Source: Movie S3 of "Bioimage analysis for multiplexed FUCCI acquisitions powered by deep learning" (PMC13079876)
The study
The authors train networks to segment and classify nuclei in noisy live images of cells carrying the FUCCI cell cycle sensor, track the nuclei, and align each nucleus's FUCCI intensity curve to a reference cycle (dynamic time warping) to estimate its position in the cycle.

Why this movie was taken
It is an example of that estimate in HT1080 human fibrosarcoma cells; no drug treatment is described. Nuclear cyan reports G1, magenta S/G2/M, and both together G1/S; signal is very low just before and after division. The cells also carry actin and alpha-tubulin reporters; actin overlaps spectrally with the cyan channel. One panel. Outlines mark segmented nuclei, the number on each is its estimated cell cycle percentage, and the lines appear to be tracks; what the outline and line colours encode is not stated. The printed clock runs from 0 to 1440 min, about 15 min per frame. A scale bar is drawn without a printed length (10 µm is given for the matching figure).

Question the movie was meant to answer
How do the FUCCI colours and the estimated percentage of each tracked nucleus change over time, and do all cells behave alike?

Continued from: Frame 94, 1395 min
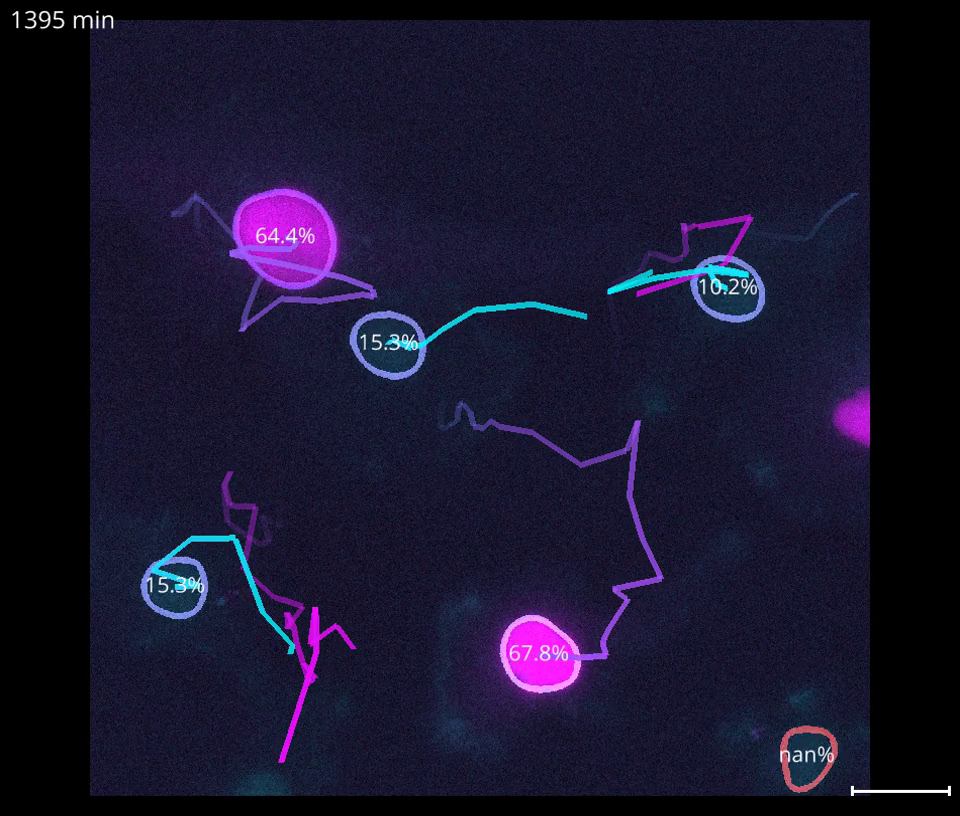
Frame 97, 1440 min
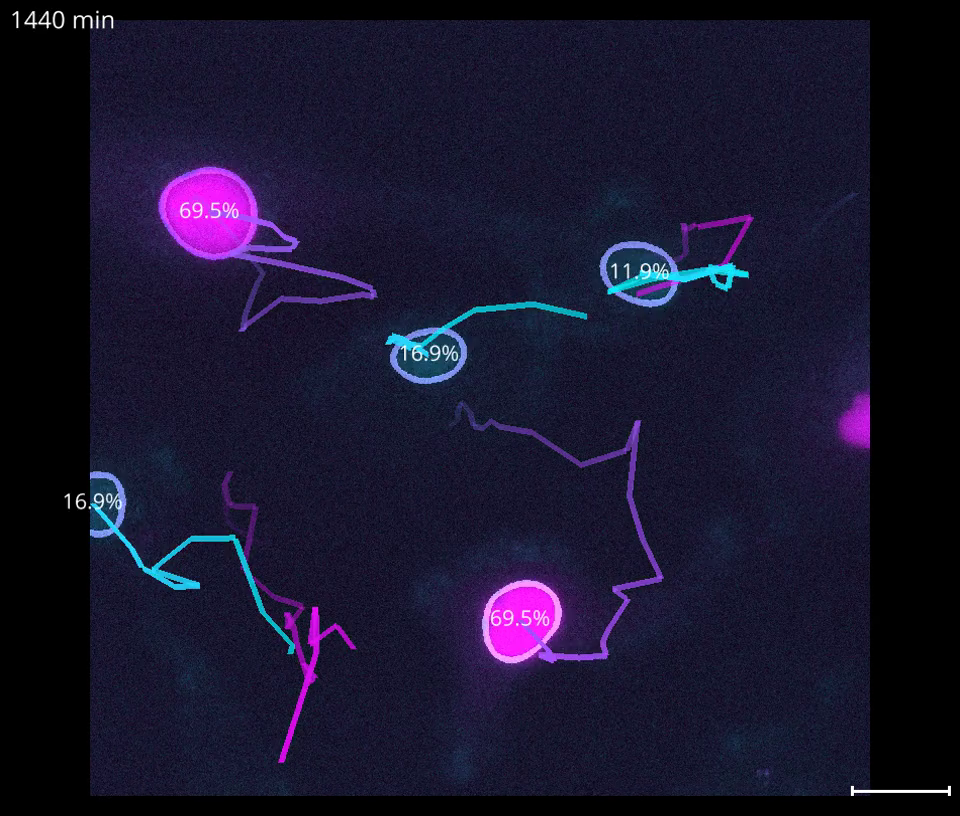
The three new daughters in view continue into early G1, nearly 3 h after their mothers lost the S/G2/M reporter. Their even nuclear fill is now slightly clearer, which supports my reading of it as the first Cdt1 fragment; their mothers showed theirs at a similar age. The upper sisters turn and crawl toward each other, while their lower cousin migrates to the edge.

The delayed cell's nucleus contracts by about 10% and brightens at 1440 min with nearly unchanged summed reporter, so this is reversible flattening rather than mitosis. It and the inner second sister both end at 69.5%, after very different G1 lengths. The latter turns toward an arc, probably actin, that has shifted to its flank. Counted from loss of the G1 signal, neither is overdue: the first sisters took about 7 h to reach mitosis, and these have had 6-7 h. Counted from the first S/G2/M signal, the delayed cell has gone over 12 h, against about 8.5 h in the first sisters.

These cells therefore do not behave alike: G1 before the first S/G2/M signal ranged from about 4 h to at least 11.5 h, while one sister pair stayed synchronous through division. The reporters follow the phases, but the percentage often lags.

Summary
FUCCI follows two degradation systems. In the original design, SCF-Skp2 destroys the Cdt1 fragment from S phase onward, while APC/C destroys the geminin fragment from late mitosis through G1 (PMC10958192). These HT1080 cells started out of step, two in G1 and two in S/G2/M. One G1 cell began gaining S/G2/M reporter at about 100 min, lost its G1 signal by about 360 min and left view. Both S/G2/M cells divided, spilling reporter into the cytoplasm (from 450 and 495 min) and losing it by about 480 and 540 min, as expected if APC/C switched on. The first daughter pair accumulated a weak G1 signal, switched to S/G2/M dominance by 795 min and divided together at 1245-1290 min, a generation of about 13.5 h. The second pair crossed G1/S later, from about 885 min. The other starting G1 cell gained S/G2/M reporter from about 690 min, hidden beneath a saturated G1 signal, and cleared the G1 signal only by about 1050 min. At the end, it and one second-pair sister were still in S/G2, and three new daughters in view were in early G1.

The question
The movie answers this partly. The reporters followed the expected order: dark after division, G1 signal, a mixed state, S/G2/M signal, then loss at mitosis (495, 690, 930, 1170 and 1275 min). Cells clearly did not behave alike: G1 before the first S/G2/M signal lasted about 4 h in the first sisters, about 6 h in the second pair and at least 11.5 h in the delayed cell. The percentage generally rose and fell after division, but with plateaus, jumps and late responses. At 840 min, the delayed cell, still full of G1 reporter, read 49.2%, while first sisters that had already cleared theirs read 42.4% and 44.1%. The sample is small, cells leave view and no independent phase marker is shown, so accuracy cannot be judged.

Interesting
1. The first sisters differed by about 15 min in S/G2/M rise and stayed within about one frame at mitosis; the second pair differed by about 30-45 min, against hours between families. Cycle lengths are similar in sisters of many cell types, probably through inherited regulators (PMC7018508). Two pairs cannot show which regulator acts here. Tracking many pairs with a CDK2 sensor and p21 reporter would test it.

2. The delayed cell carried both reporters for nearly 6 h, the edge cell for about 4 h and the first sisters, with little G1 signal, for about 1.5 h. A long G1 may build a Cdt1-fragment load that takes longer to clear after APC/C switches off; slower S-phase entry could also explain the overlap. I am confident of the overlap, not its cause, because the G1 signal is clipped. Unsaturated imaging with a replication marker such as PCNA would separate these.

3. The delayed nucleus narrowed and brightened, then widened and dimmed, while its summed reporter stayed nearly constant. Brightness therefore partly reports nuclear shape, which can confuse intensity-based cycle estimates. I am fairly confident of this; that actin-driven forces cause it is a guess. Three-dimensional imaging of total nuclear reporter, with spectrally separate actin and mild contractility inhibition, would test it.

